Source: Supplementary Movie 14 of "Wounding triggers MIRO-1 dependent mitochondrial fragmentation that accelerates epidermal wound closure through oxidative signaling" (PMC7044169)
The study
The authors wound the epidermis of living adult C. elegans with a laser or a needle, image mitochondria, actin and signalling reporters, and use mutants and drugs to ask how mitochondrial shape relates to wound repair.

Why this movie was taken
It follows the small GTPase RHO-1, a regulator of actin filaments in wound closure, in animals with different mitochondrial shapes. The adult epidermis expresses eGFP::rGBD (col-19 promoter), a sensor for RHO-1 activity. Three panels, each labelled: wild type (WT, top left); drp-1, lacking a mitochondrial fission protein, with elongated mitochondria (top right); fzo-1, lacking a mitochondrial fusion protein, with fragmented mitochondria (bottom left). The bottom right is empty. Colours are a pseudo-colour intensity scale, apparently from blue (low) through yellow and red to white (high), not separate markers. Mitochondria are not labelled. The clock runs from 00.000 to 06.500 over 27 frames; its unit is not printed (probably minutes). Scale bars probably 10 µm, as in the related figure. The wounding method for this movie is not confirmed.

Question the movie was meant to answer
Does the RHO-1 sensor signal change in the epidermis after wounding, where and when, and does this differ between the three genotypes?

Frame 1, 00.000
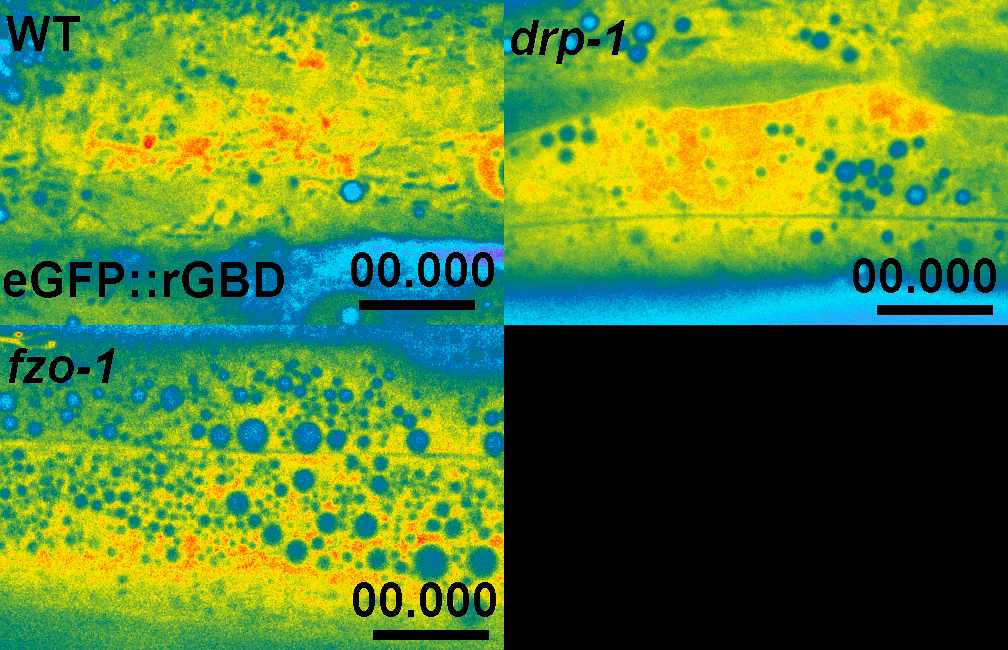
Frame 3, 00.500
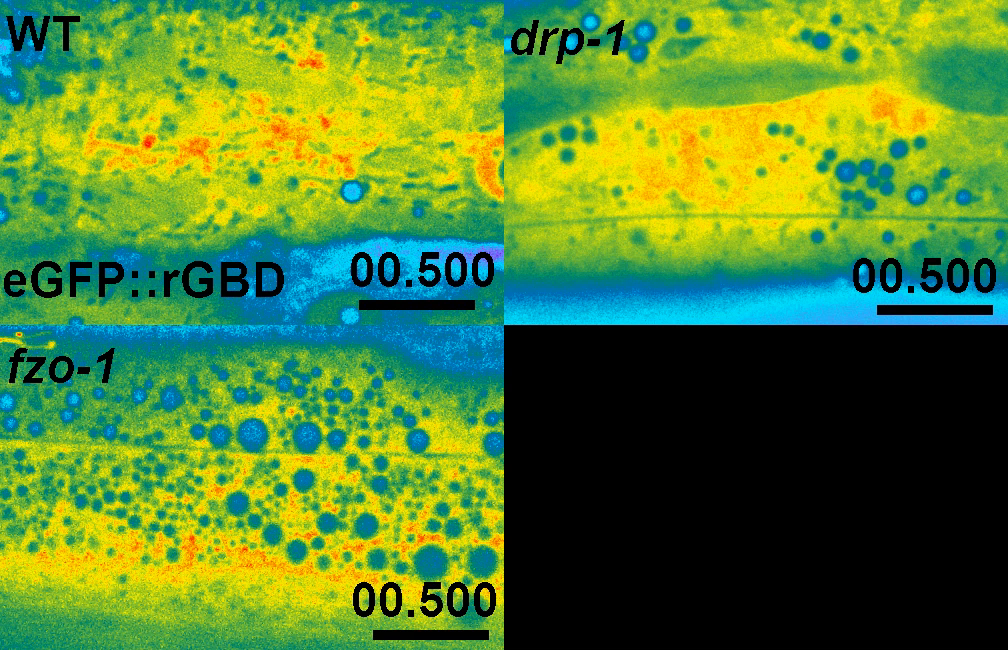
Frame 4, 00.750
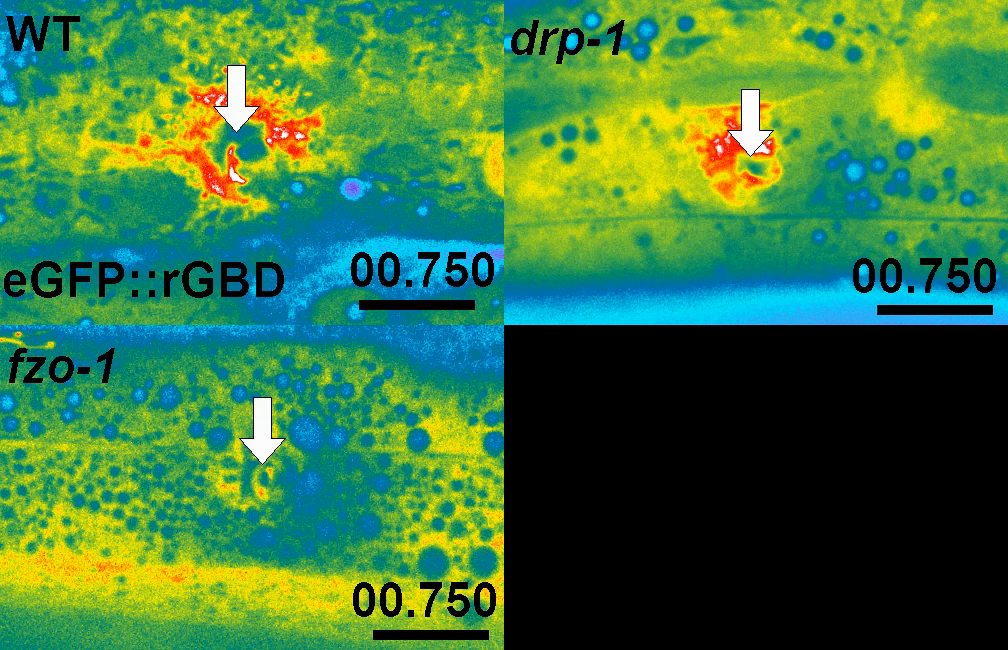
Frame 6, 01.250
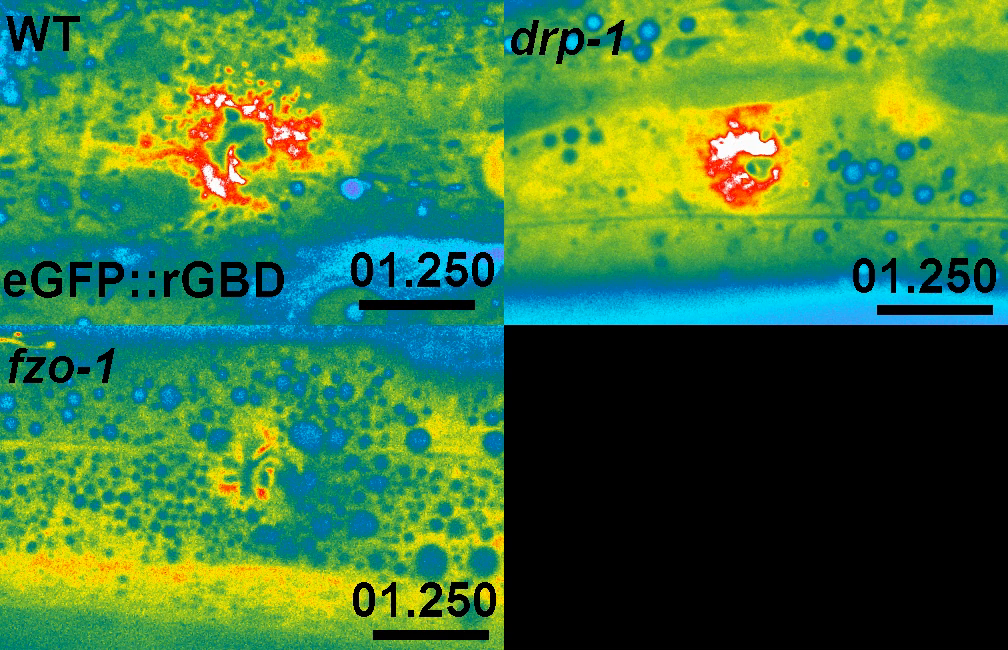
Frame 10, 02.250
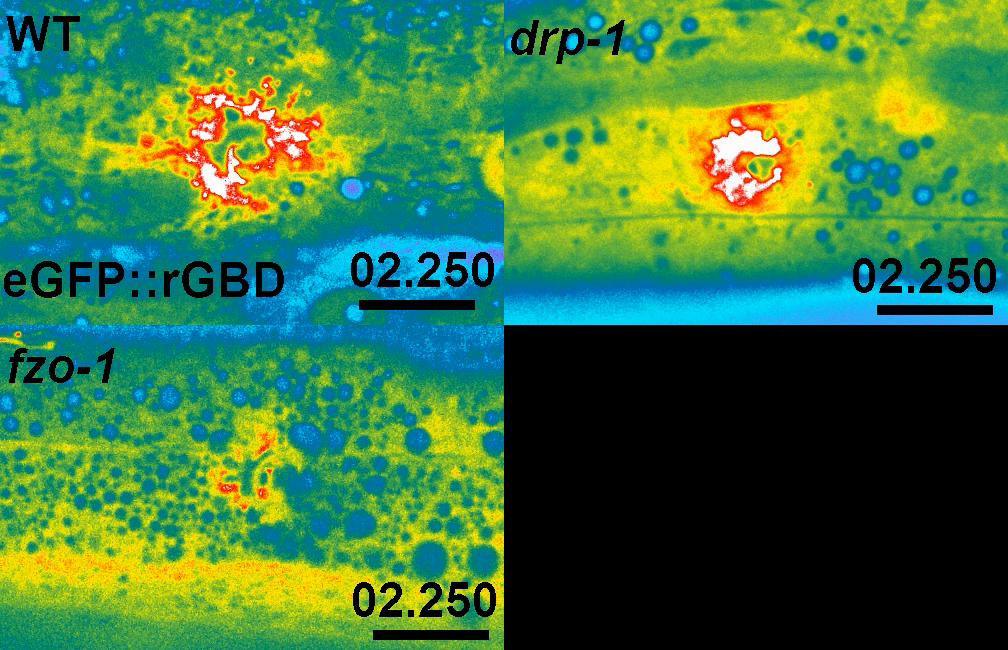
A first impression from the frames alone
A large organelle seems to vanish at the moment of wounding, and a sensor streak lies about where it was. Frames: up to 00.500 one of the largest sensor-excluding organelles sits at the future wound site. From 01.000, once the arrow is gone, it is no longer recognisable, although other large organelles in the same row and farther away keep their places. The narrow, partly double streak of RHO-1 sensor lies about there. Inference: the wound may have burst, collapsed or displaced a droplet or vesicle, and the streak could be sensor on its folded surface or in the slit it left, not a piece of wound collar. The organelle could also have absorbed part of the damage, which would offer another reason for the weak fzo-1 response. Loss of focus is possible, and the arrow hides the event at 00.750.

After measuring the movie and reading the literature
Two large organelles disappear beside a worm wound
When the skin of one fzo-1 mutant worm is wounded by laser, 2 of its 18 large round organelles, both next to the wound, disappear from the image within one frame, together with the other landmarks there; whether they burst or moved out of view, and what the bright streak beside one of them is made of, is untested.

What would decide this is missing: a z-stack, an organelle or membrane marker, and a second fzo-1 wound with a before image. The movie is one plane of one animal.

The first reader saw one of the largest round, sensor-free organelles in the fzo-1 epidermis vanish at wounding. That is right. It is about 2.5 um wide if the bar is 10 um. Its interior goes from the bottom of the colour scale to a cytosol-like level between frames 3 and 5, and the part beside the arrow was already filled in frame 4. It was not alone: 2 of 18 large organelles lose all their dark pixels, and these are the two nearest the wound; 16 remain. Allowing a 12-px shift, the reader's organelle is still not found (overlap 0.03), while the second may have moved (0.43).

The loss looks like local damage or displacement. Within 30 px of the wound, tissue texture matches its earlier state no better than unrelated tissue (0.35; null 0.38), and matching recovers to 0.92 beyond 110 px, so whole-field focus loss is unlikely. One measurement speaks against a simple round core: an organelle at 45 px on the right stays, while the reader's at 44 px goes.

The streak is probably not the organelle, but this is less firm. In frame 5 only 11% of it lies inside the old outline. As it thickens the share rises to about 30% by frames 10-14, and it follows the right-hand margin; leftward drift could contribute. For an ordinary wound structure speak a similar tongue in the WT wound with no large organelle visible before, a loop in drp-1, arcs in all four images of Fig. 7f, and a ring in one WT wound with a tubulin marker.

Bursting, fusion and displacement in depth remain untested. So does the idea that organelles absorb damage and weaken the response; the paper's weaker signal rests on 44 fzo-1 and 46 eat-3 animals.

The paper reports sensor intensity only. Supplementary Fig. 7, cited for the sensor, has no sensor panel as supplied. The movie legend says laser wounding. Organelles missing at a laser wound are a known kind of event: mitochondria are absent from the wound centre in Movie 3. The nearest opened paper besides the source, PMC10176212, describes membrane structures gathering at wounds, not organelles lost. What is new is one description in one animal; interest is low.

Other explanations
(1) Burst or collapse of the organelle: about 35% (one form of the best explanation). For: lost within one frame, and no in-plane match within 12 px (overlap 0.03). Against: no direct sign of content release. Streak as its folded remnant: about 12%. For: margin-following, growing overlap. Against: 89% of streak pixels outside the outline in frame 5, tongue in WT without a large organelle.
(2) Displaced intact in depth or sideways: about 40%. For: organelles just outside the core move and flatten; the second organelle reaches 0.43 overlap after a shift. Against: reader's organelle not found within 12 px in plane. Merging with the right neighbour: the area rise 446->1186 px is threshold leakage into dark tissue, so no evidence.
(3) Whole-field focus loss: about 5%. Against: 16 of 18 large organelles remain, far tiles match at 0.92. Local tilt is not excluded and falls under (2).
(4) Splice, drift, display: about 2%. Against: frame 1->3 control 0.98-0.99, far-field shift under 1 px.
(5) Organelles absorb damage and weaken the fzo-1 response: about 5%, untested. Fig. 7g: weaker in fzo-1 (n=44) and eat-3 (n=46).

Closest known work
Nearest opened: PMC7044169 (source): same movie; reports weaker RHO-1 sensor intensity in fzo-1 and eat-3, and mitochondria fragmenting and missing around laser wounds; nothing on large sensor-excluding organelles. PMC7855202 (review, passages opened): local RHO-1 control by mtROS and patching of wounds by pre-existing vesicles in the same tissue; recruitment, not loss. PMC10176212 (passages opened): large vesicle-like membrane structures accumulate at needle wounds in this epidermis; other markers, longer times, no organelle loss. Not opened, search openings only: PMC13762749 (ESCRT-III ring at large C. elegans wounds), PMC3004847 (C. elegans lipid droplets, a possible identity). Left as new: only the description that 2 of 18 large sensor-excluding organelles vanish in one frame in one wound. 10 literature searches, in open titles and abstracts only, gave no such report.

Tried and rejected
Blob survival with +-9 px search: 80% 'kept' even in the core, because dense small organelles match by chance; it went against a pure loss of all organelles and is not used. Area growth of the right neighbour as merging: threshold leakage. Arrow-covered pixels in frame 4 (rank 8.0): not used. The earlier 48-px null was replaced by a 40-px null matched to the tiles. Fixed dark threshold in a check favours 'kept' in the dark right-hand tissue. Streak overlap in a check is not drift-corrected; the animal drifts left later, which may carry the streak towards the old outline. Colour ranks are ordinal and panels may be scaled separately. Movies 3, 4, 9 could not test the loss.

